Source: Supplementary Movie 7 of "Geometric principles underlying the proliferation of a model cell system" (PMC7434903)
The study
The authors grow L-forms of the bacterium Bacillus subtilis, variants that live without a cell wall and do not need the FtsZ division machinery, in agarose microfluidic channels of different widths. They film growth, chromosome arrangement and division.

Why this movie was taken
It is part of the work on where L-forms divide relative to their DNA. An L-form of strain 4739 (LR2 ΩamyE::neo hbsU-gfp) is filmed in a channel 1.8 µm wide (Chip No. 7) and about 1.6 µm high. The channels open into gutters through which fresh medium flows. It is a single panel, an overlay of bright field (grey, cell outlines) and HU-GFP (green, a DNA-binding protein that marks the chromosomes, or nucleoids). No DNA replication inhibitor is mentioned for this movie. Frames are 5 min apart, 56 frames, so about 4.6 h; time-lapses were run at 32°C unless otherwise stated. The description gives a 5 µm scale bar; no clock is visible in the first and last frames.

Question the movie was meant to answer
As an L-form grows in a wide channel, where do constrictions and divisions happen relative to the chromosomes, and what becomes of the DNA and the daughter cells?

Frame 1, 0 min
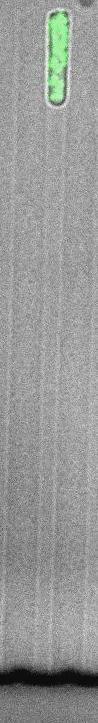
The L-form is a *B. subtilis* cell bounded only by its membrane. Without a peptidoglycan wall it cannot hold a rod shape, and it does not need an FtsZ ring to divide. In other work, L-forms proliferate by making surplus membrane: when surface area outgrows volume, the cell deforms, constricts and pinches into daughters of variable size (PMC5390494). DNA replication continues, so a growing cell can accumulate many chromosomes. HU-GFP coats that DNA and reports where it lies.

The agarose channel stands in for the missing wall, and its open end at the gutter gives the cell room to elongate and access to fresh medium. The experiment asks whether this confinement lets chromosomes separate along the cell, and whether constrictions fall between them or ignore them.

At the start a single L-form sits deep in the channel, far from the gutter, as a smooth rod roughly 10 µm long (taking its width as that of the 1.8 µm channel) with rounded ends, a shape probably imposed by the channel. HU-GFP fills nearly its whole length and width, broken only by small irregular gaps, so it probably holds several chromosomes packed together, possibly side by side, rather than clearly spaced in single file. Neither the outline nor the DNA shows a constriction or full-width gap, so no division site is yet apparent.

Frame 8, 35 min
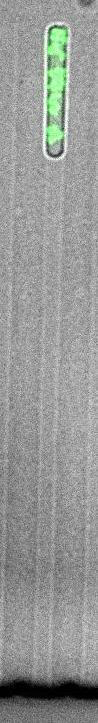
The L-form is growing, and the channel walls turn that growth into length: the cell gets about 40% longer in 35 min, to roughly 14 µm, while its width stays the same. Its far end barely moves relative to the channel once stage drift is discounted, so the gutter-facing tip does the advancing. That advance is uneven, nearly pausing between 20 and 30 min and then resuming. New membrane is probably being added while the volume rises, so little surplus is left to fold inward.

The packed DNA is opening into clumps. A gap about a third of the way from the far end persists and clears from 25 min, and by 35 min another separates a compact HU-GFP mass near the advancing tip. Chromosome segregation and simple spreading into a longer cell could both contribute. The DNA still shifts between frames: the tip is DNA-poor at 20 min, refilled by 25 and empty again at 35. Neither gap is matched by a constriction, so DNA-free space alone has not yet triggered division.

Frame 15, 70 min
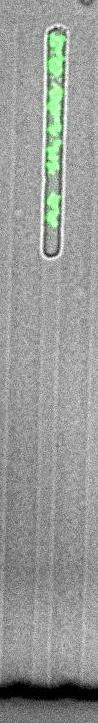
The L-form is still one cell, now elongating steadily: its tip advances about 1.5 µm every 5 min without the earlier pause, and its length reaches roughly 25 µm. Its body has also become about 15% slimmer, so some lengthening comes from narrowing as well as added volume. A thinner cell has more membrane per volume, which in other work favours deformation.

The chromosomes are spreading into something closer to single file. The HU-GFP mass near the tip stays separate and travels gutterward, lengthening into a lobed body about 4 µm long; replication or decompaction could explain this. The gap behind it widens to about 1.8 µm, and the tip beyond it is now persistently DNA-free, because the DNA lags the membrane front. Segregation and passive carriage by elongation remain indistinguishable.

By 70 min the outline shows a faint one-sided dent at the widened DNA gap, barely detectable at 65. It could be an early constriction, but it is very shallow and the cytoplasm there is still clearly continuous.

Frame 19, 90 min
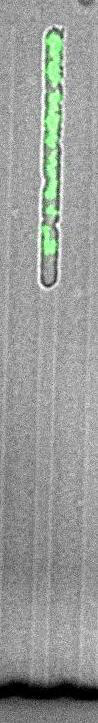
The L-form has started to deform inward as its elongation slows. The tip advances about 1 µm in the first 5 min but only about 0.6 µm in the last, bringing the cell to roughly 28 µm. If membrane synthesis continues while lengthening falters, the surplus membrane would buckle away from the channel wall, which fits the wavy outline at 90 min.

Two one-sided folds now stand out, on opposite sides. The faint dent seen at 70 min has persisted at the same place and deepens sharply between 85 and 90 min. The other fold, nearer the tip, can be traced back faintly to about 75 min and is clear by 85. Both hold their positions along the channel while the tip moves on, so membrane or a feature of the channel may be pinning them there.

The chromosomes move relative to these folds. The dent began at the DNA-free gap, but DNA from the rear has since moved gutterward and now lies across it, while the tipward fold cuts into the leading HU-GFP mass. By 90 min most of that mass lies on the tip side, with a small piece behind. The fold may have displaced or split this DNA, though chromosomes were also shifting on their own. A fold can therefore arise over DNA or be re-entered by it, and neither site has yet divided.

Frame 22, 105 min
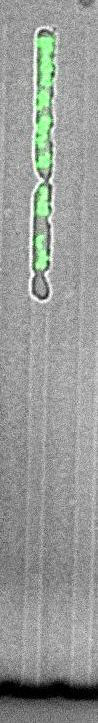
The L-form's surplus membrane abruptly collects into two deep, two-sided constrictions between 100 and 105 min. The tip advances about 1.2 µm by 95 min, then slows and stops, so probably added membrane no longer goes into length. The one-sided fold nearest the leading nucleoid does not win: it persists through 100 min, beside a DNA-free gap, then largely flattens. The dent farther back, present since about 70 min, becomes the deep mid-cell neck instead. Such reversibility suits a fluid membrane in which folds compete for surplus area, though the frames cannot show lipid flow.

HU-GFP still spanned the mid-cell dent at 100 min, but the neck is DNA-free at 105, with chromosomes on both sides. DNA lying across the fold may have held it open until it cleared, or the constriction itself pushed the DNA aside. The other neck lies just beyond the leading nucleoid, setting off a DNA-free bulb nearly 3 µm long. If it seals, that daughter would lack a chromosome. The bulb's neck still looks open, and neither separation is established.

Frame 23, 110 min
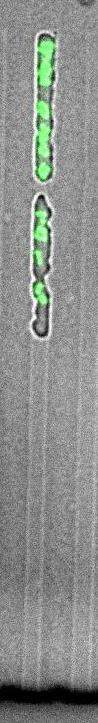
The L-form has divided: its mid-cell neck, already DNA-free at 105 min, has pinched through, leaving two daughters of roughly 15 to 16 µm about 1 µm apart. Both keep HU-GFP, so this cut fell between chromosome masses. The deep-end daughter's new pole is already rounded, as expected of fluid membrane resealing, whereas its sister's still tapers and has an uneven bulge beside it. No tether is visible, though a very thin one could escape bright field.

The gutter-side daughter is now free to slide, and its tip advances nearly 4 µm. About 2.5 µm of that is lengthening as the cell slims, too abrupt for growth alone and probably mainly a change of shape.

The DNA-free bulb did not seal off. A neck now lies about 6 µm from the tip, with a HU-GFP clump just beyond it. Either the old neck relaxed and another formed farther back, or DNA and cytoplasm passed through it; the frames cannot decide. If this neck closes, the tip daughter could inherit DNA.

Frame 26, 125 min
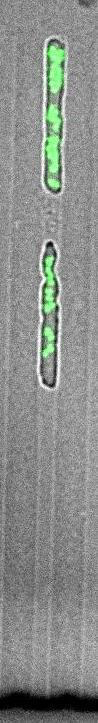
Neither daughter divides again. The gutter-side daughter slides away from its sister, widening the space between them from about 1 to 5 µm. Active pushing by the deep-end daughter is unlikely, since it lengthens by only about 0.7 µm and its new pole stays well behind. Fluid movement in the channel may carry the freed cell, though no flow is visible. Faint specks in the space from 120 min could be debris or tiny vesicles left by division.

The sliding daughter's neck fails. It is narrow and DNA-free at 115 min, becomes an offset bend at 120, and by 125 leaves only shallow dents and a narrower rear, with length nearly unchanged overall. The membrane has probably relaxed or redistributed its surplus, so an unsealed constriction remains reversible even at a DNA gap. HU-GFP shifts gutterward into the formerly empty neck region, although a smaller gap remains, and it now runs unbroken through the narrow rear. The leading tip stays DNA-free for about 3 µm.

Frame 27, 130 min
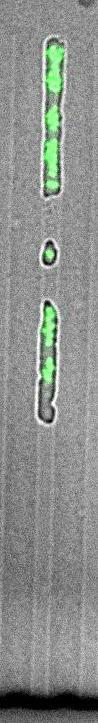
The gutter-side daughter divides again, very unevenly: its slim rear pinches off as an oval cell about 2.6 µm long, leaving a sister of roughly 13 µm. The rear dents at 125 min were therefore probably a constriction under way rather than only relaxed membrane. Combined length hardly changes, so the cut partitions existing cell material.

Unlike the first division, this one went through DNA-bearing cytoplasm. HU-GFP ran unbroken through the slim rear at 125 min, and by 130 min both products carry it, the small one only as a compact spot, about a tenth of the pair's HU-GFP area. That pair total is nearly the same as before the cut, so little or no DNA was lost. Severing of a chromosome by the closing membrane is the likelier reading, but the five-minute step cannot exclude a whole one being drawn aside. With so little DNA the small cell may well lack a complete chromosome.

The small cell stays where the old rear pole was, while its sister, still tapered behind, slides about 4 µm gutterward. That movement may have helped stretch the neck. A new one-sided notch indents the sister's DNA-free tip, but the tip remains attached. The deep-end daughter barely lengthens.

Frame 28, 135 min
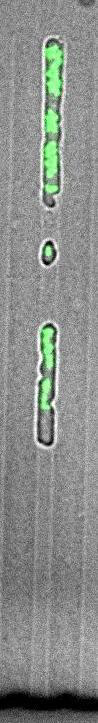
The deep-end daughter now deforms at its new pole, pushing out a slim, DNA-free knob a little over 1 µm long beyond a notch just past its last HU-GFP clump. That accounts for its roughly 1 µm lengthening, after almost none in the previous interval. Surplus membrane has probably been drawn into the fluid pole; whether the knob will seal off or be reabsorbed is not yet clear.

The gutter-side sister slides another 2.5 µm or so without lengthening, and its tapered rear becomes blunter, as expected of membrane relaxing after separation. The one-sided notch does not travel with it: the indentation stays at the same place along the channel while the tip moves from about 2.3 to 4.4 µm beyond it, and HU-GFP now runs past it. The notch noted at 130 min may thus reflect a local irregularity of the channel rather than a fixed constriction, though a new fold there is possible. The small cell stays put, keeping its HU-GFP spot without obvious growth.

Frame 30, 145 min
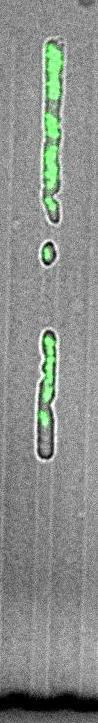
The deep-end daughter keeps its new knob and extends it instead of reabsorbing it, and DNA enters it. The knob roughly doubles to nearly 3 µm, accounting for most of the cell's 1.6 µm lengthening, which is faster after 140 min. HU-GFP sits beside the notch at 140 min and reaches past it by 145, leaving only the far end DNA-free. The neck is therefore probably open, and if it closes the tip daughter could carry DNA. The chromosome may have been drawn in with flowing cytoplasm, though diffusion would look similar.

The gutter-side sister stays put until 140 min, then shifts about 0.7 µm. Its rear slims and becomes wavy, but no neck closes. Its chromosomes rearrange: the gap near the rear fold fills, while a new gap separates a small clump nearer the tip, so DNA gaps still come and go without a cut. The small cell remains unchanged, HU-GFP spot included, giving no sign yet of growth.

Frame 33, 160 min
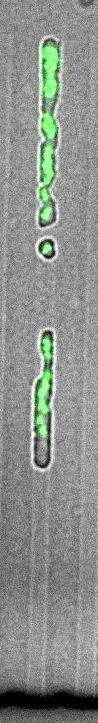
The deep-end daughter is now deforming along much of its length rather than elongating: it gains only about 0.5 µm, while its outline turns wavy, with the clearest narrowings beside HU-GFP gaps. Its knob persists and fills. The notch deepens by 155 min, and by 160 the slim knob has become a narrow, bent stretch leading to a swollen end, each with its own HU-GFP clump. Cytoplasm and DNA probably moved through a still-open neck, although reshaping of membrane already there could contribute. No cut is established, but a tip daughter would now carry DNA.

The gutter-side sister lengthens about 0.9 µm, mostly by 150 min, with its rear pole fixed. Its DNA front spreads about 0.9 µm gutterward, past the fold, while its slim rear narrows and HU-GFP thins there at 160 min, making this a candidate division site. The fold itself becomes shallower, weakening the idea of a rigid channel irregularity.

The small cell rounds up by 155 min, as an unstretched fluid membrane should, and keeps its HU-GFP without clear growth.

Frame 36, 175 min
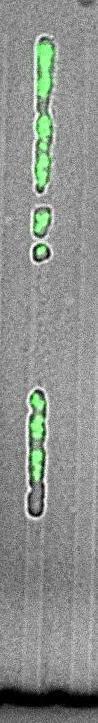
The deep-end daughter divides between 170 and 175 min, when its bent neck gives way after changing little until then. It releases a compact cell about 3.4 µm long and keeps a body of about 17 µm. The released cell holds a substantial HU-GFP mass, probably the two earlier clumps merged, so DNA that entered the knob before closure has been inherited. The cut falls beside a DNA-poor taper on the parent. The released cell comes to rest against the old small cell, which keeps its HU-GFP.

The gutter-side sister lengthens about 1.3 µm by 170 min with its rear fixed. It then slides abruptly, shortening by about 2.4 µm as its rear advances farther than its tip. Its thin rear, through which HU-GFP still ran, has vanished. The cell's projected area falls by only about 3%, and no fragment or speckled debris is left behind, so the tail most probably retracted into the body rather than lysed. DNA lying through the narrowing may have kept it from closing. A clearer constriction now sets off its DNA-free tip. It is still attached, and lies gutterward of the old fold, so that channel position alone does not explain it.

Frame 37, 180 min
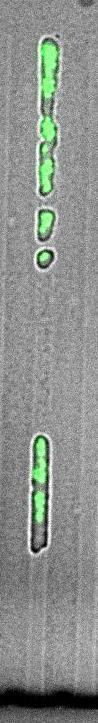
The gutter-side sister's tip constriction fails: within 5 min its deep notch flattens and the cell becomes an almost smooth rod. It slides 4 to 5 µm toward the gutter while shortening by roughly 1 µm. Filling in the folds lets the same volume fit into a shorter body, so relaxation of membrane and cytoplasm is more likely than loss of material, and no fragment is visible behind it. The tip remains attached and DNA-free for about 3 µm, so an empty region alone again does not ensure a cut. A faint dent remains at nearly the old place along the channel, now beside a gap between chromosomes. This revives a local channel effect as one contributor to the notch. Toward the rear, HU-GFP clumps merge into a more continuous mass.

The deep-end daughter barely changes length, but the waist between its two gutter-side HU-GFP masses sharpens, with DNA still close to both sides. The two small cells remain separate and keep their HU-GFP, without clear growth.

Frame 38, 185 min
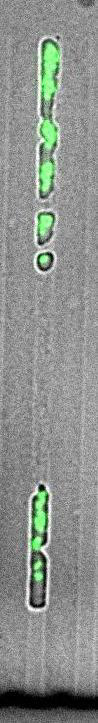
The gutter-side sister folds inward again just after its outline had smoothed, which suggests that its surplus membrane was redistributed rather than lost. It slides 5 to 6 µm gutterward and lengthens by about 0.6 µm, partly regaining its earlier length. A deep one-sided furrow now lies about 6 µm from its tip. This site is several micrometres gutterward of the 180-min dent, so that channel irregularity cannot explain it.

The furrow sits beside chromosomes: a HU-GFP clump abuts its rear side, a short gap follows, and two small spots lie beyond. The leading DNA mass has probably been partly divided or displaced. If the neck closes, the tip daughter would inherit DNA, but separation is not established. A tiny DNA-free bead has also appeared at the tapered rear pole, perhaps a membrane protrusion or vesicle.

The deep-end daughter scarcely lengthens, but a HU-GFP gap opens on the gutter side of its waist without a cut. Both small cells retain DNA without clear growth.

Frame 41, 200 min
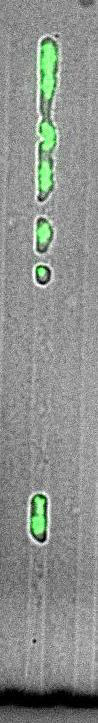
The gutter-side sister loses its front half between 185 and 190 min, probably because the deep furrow closed or tore. A compact rod about 5 µm long remains where its rear was, resealed and rounded, with two HU-GFP lobes. The missing front was nearly 6 µm long. The cell's HU-GFP area falls by about two fifths, more than the two front spots can account for, so the clump that abutted the furrow was probably lost as well; compaction of the remaining DNA could explain part of the drop. Its fate is hidden by the five-minute step. Lysis is the likelier reading: faint specks lie where it had been and fade over the next frames, and a dark bead without HU-GFP drifts gutterward at about 1 µm per frame. Leaving the channel intact would have required well over 10 µm of movement, far beyond the earlier slides, but sudden expulsion cannot be excluded.

The survivor then barely moves or grows, and its former rear bead is gone, either reabsorbed or lost. The compact cell lengthens slightly and shifts its tapered, DNA-poor end gutterward; the small round cell shifts by just over 1 µm, then stops. Both keep HU-GFP. The deep-end daughter's waist persists beside DNA without a cut.

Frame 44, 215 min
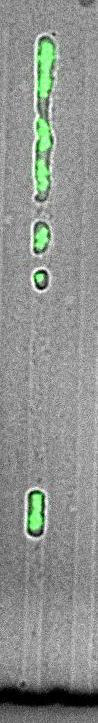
The deep-end daughter abandons its waist rather than dividing. The one-sided fold beside its middle chromosome mass holds through about 205 min, shallows by 210 and is largely flattened by 215. HU-GFP stays continuous there, so the DNA may have resisted closure, though relaxing membrane alone would also explain it. The slim, DNA-poor stretch deeper in the cell persists and is now the clearer candidate division site, still uncut. Length barely changes, so surplus membrane is probably being redistributed more than added.

The rod-shaped survivor near the gutter shows the same fluidity: its slanted gutter-side pole becomes evenly rounded by 210 min, without measurable growth. HU-GFP still runs along it as one lobed mass. It shifts slightly deeper, while the dark bead travels more than 4 µm gutterward in uneven steps. The bead therefore seems to move freely, by fluid flow or Brownian motion. The small round cell edges slightly gutterward after 210 min; both small cells keep their DNA.

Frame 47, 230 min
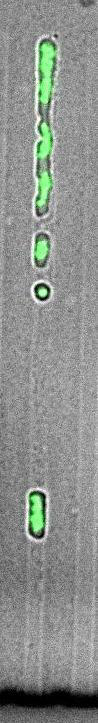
The deep-end daughter lengthens without dividing, gaining roughly 1.2 µm, nearly all by 225 min, as its gutter-facing pole extends. Its projected area rises by only about 1% while it slims, so this is mostly reshaping of existing cell material rather than growth. Its slim, DNA-poor stretch stays joined, but by 230 min a sharp one-sided notch marks its border with the middle chromosome mass. This strengthens it as a candidate site, though earlier notches have vanished. Near the gutter-facing pole another one-sided notch appears by 220 to 225 min, and HU-GFP spreads past it into the formerly DNA-poor tip, so DNA again occupies a fold. The gap behind the leading mass widens to about 1.4 µm without a matching deep constriction. Segregation or cytoplasmic movement could separate these masses.

The two small cells shift gutterward by 1 to 1.5 µm, roughly in step with the advancing pole. The growing pole may be displacing them through fluid or an unseen contact, whereas the distant rod neither moves nor grows measurably. The smallest cell relaxes from oval to nearly spherical, as membrane tension favours in an unconfined L-form. Its single HU-GFP spot changes sides and then looks central, probably through cell rotation or nucleoid movement inside it; neither small cell shows clear sustained growth.

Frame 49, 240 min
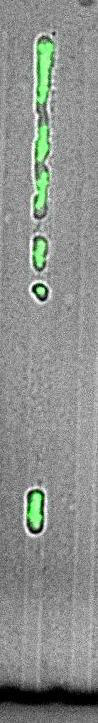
The deep-end daughter again redistributes its folds without dividing. The sharp notch beside its middle chromosome mass shallows by 235 min and is gone by 240, and the HU-GFP mass that had curved around it straightens. The slim, DNA-free stretch just behind remains, so the notch weakens as a predictor while the waist itself stays a candidate site. By 240 min a new one-sided fold indents the opposite side farther gutterward, at the gap between the middle and leading chromosome masses. That gap had no deep constriction at 230 min and has since narrowed as HU-GFP closes in on it, so the fold arrives after the gap rather than opening it. A second fold, on the other side and nearer the pole, cuts into the leading mass itself, and HU-GFP runs straight through it. Lengthening is about 0.6 µm with almost no gain in projected area, consistent with surplus membrane moving between sites.

The smallest cell departs from its sphere by 240 min, becoming slightly angular, perhaps from slack membrane or contact with the channel. The compact cell's HU-GFP looks briefly bilobed at 235 min, then continuous, so this was not stable segregation. The distant rod shortens by about 7% at 240 min, probably a change of shape; none of these cells grows measurably.

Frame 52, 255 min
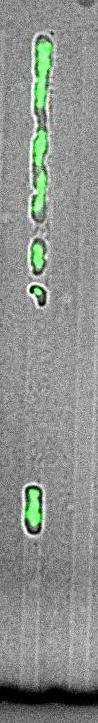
The smallest cell now deforms on its own. Angular at 240 min, it draws out step by step into a bent, comma-shaped cell whose gutter-facing side becomes a slim tail by 255. Its HU-GFP stays at the deep end, leaving the tail DNA-free, so the membrane reshapes without the chromosome leading the way. The cell, no longer held near a sphere, has probably gained surface relative to volume, through continued membrane synthesis or loss of water. The tail is still attached; if it sealed, it would lack DNA.

The rod near the gutter recovers from its brief shortening at 240 min, mostly by 245, and ends only a few per cent longer than it was before that. This looks like shape change more than growth. HU-GFP reshapes and leaves the gutter-side pole increasingly empty, with no matching constriction.

The deep-end daughter gains about 0.6 µm. Its DNA-free waist persists without a cut, as do both gutterward folds: one at the leading gap, the other across the leading chromosome mass. HU-GFP stays continuous through the second, so DNA there may be keeping it open.

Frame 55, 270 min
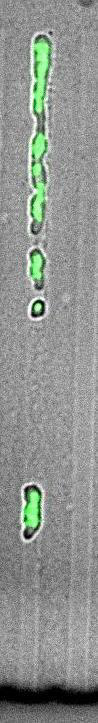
The smallest cell loses its DNA-free tail without sealing it off. It is still comma-shaped at 260 min, but by 265 it is compact, about 1.6 µm gutterward, with HU-GFP near its centre and no fragment beside it. The tail was probably reabsorbed, although rotation could have turned it out of view, so the surface gain inferred at 255 min is less secure.

The other three cells push out slim, DNA-free tips toward the gutter. The deep-end daughter lengthens by about 1.3 µm, fastest between 260 and 265 min, as its pole narrows. The compact cell shifts gutterward and gains about 0.5 µm with a tapered pole, while the distant rod sprouts an oblique knob at its DNA-poor pole by 270. Surplus membrane probably gathers where no nucleoid fills the pole, but no tip has separated.

The deep-end daughter's empty waist stays uncut. DNA from its middle mass extends past the neighbouring fold by 265 min, and by 270 a small clump beyond that fold stands apart from the mass it came from. The pole-side fold still cuts into the leading mass, with HU-GFP continuous through it at 270 min.

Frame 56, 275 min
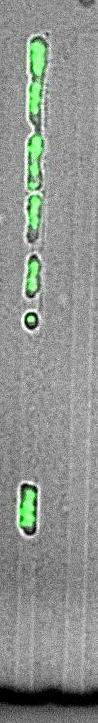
The deep-end daughter appears to be dividing at last, in the movie's final frame, and its chromosome seems to be cut with it. The bright cell-edge halo now crosses the body at the pole-side fold, where HU-GFP had run continuously through the narrowing up to 270 min. The membrane therefore probably closed through the leading chromosome mass rather than at a DNA gap: a small HU-GFP clump lies against the deep side of the cut and the rest of the mass lies beyond it. Bisection is the likeliest reading, though the DNA could have been squeezed to either side within the five minutes. The gap and the clump that stood behind this mass at 270 min are still there, on the deep side.

The long-lived DNA-free waist deepens too, but a thin stretch of cytoplasm still seems to join its two sides. HU-GFP in the far-end mass also parts at a third, shallower narrowing. With no later frame no seal can be confirmed, but every product would carry DNA. The chain lengthens by only about 0.6 µm, consistent with constriction drawing on membrane already present.

The rod near the gutter reabsorbs its DNA-free knob and flattens its side dent, becoming a smooth, slightly shorter cell with no fragment beside it; that tip was reversible too. The compact cell straightens and shifts about 0.5 µm gutterward, and the smallest, nearly spherical again, moves about 1 µm. Both keep HU-GFP, perhaps displaced by the advancing neighbour.

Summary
L-forms add membrane and volume without a wall. Surplus membrane folds inward, and some folds pinch through. At first the channel turned growth into length: one cell went from about 10 µm to 28 µm by 90 min, and its packed HU-GFP-marked chromosomes spread into clumps. A shallow dent present from about 70 min deepened after 85, became a neck at 105 and divided the cell by 110 min. The gutter-side daughter slid away and shed a 2.6 µm cell with little DNA at 130 min. The deep-end daughter drew DNA into a slim knob from 145 min and released it as a compact cell at 175 min. The gutter-side sister lost its front half between 185 and 190 min, probably by lysis, and a rod survived. After that, folds mostly formed and relaxed until the final frame, when the deep-end cell was probably cut at a fold that DNA had run through for half an hour or more. Many other folds failed. Division therefore looks like membrane instability, repeatedly attempted and only sometimes completed.

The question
The movie answers it partly. Constrictions arose at DNA gaps, over chromosomes and at DNA-free tips, and chromosomes often moved into or through them. The 110 min division fell between chromosome masses, at a fold that DNA had spanned until 100 min and left by 105. At 175 min it also fell between DNA masses. At 130 and 275 min the cut came where HU-GFP had been continuous five minutes earlier, leaving DNA on both sides, so chromosomes were probably bisected. DNA in a fold may thus delay closure, but it does not always prevent it, and DNA-free space neither suffices to place nor to trigger a cut. Every surviving product kept HU-GFP, in unequal amounts. The smallest, with about a tenth of its parent's, showed no growth in 145 min, as expected if its chromosome is incomplete, which HU-GFP cannot show. The lost portion (185 to 190 min) carried DNA.

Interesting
1. Growth slowed after about 90 min. Total projected area had risen about 2.4-fold by then, but only about a quarter more by 170 min, and between 215 and 255 min the deep-end cell lengthened by about 14% with hardly any gain in area. The rod nearest fresh medium also stalled, and in two other wide-channel movies of this study cells grew on to the gutter, so neither depletion deep in the channel nor the channel itself need be the cause. Light damage or incomplete chromosomes are possible. I am fairly sure of the slowing, not of its cause; varying light dose and measuring volume would test it.

2. Constrictions were reversible (125, 180 and 270 to 275 min), yet some sites lasted: the first division site was marked some 35 min ahead, and stayed at one place along the channel. Necks may compete for a shared membrane surplus, or be pinned by the channel. Both are guesses. Faster imaging with a membrane dye, while altering lipid synthesis or osmolarity, would test it.

3. DNA entered an initially empty knob (135 to 160 min) before it closed, so late chromosome movement may rescue an otherwise DNA-free daughter. Entry is well supported, but its driver, cytoplasmic flow or segregation, is unknown. Tracking origins alongside a cytoplasmic tracer, with and without segregation proteins, could separate them.

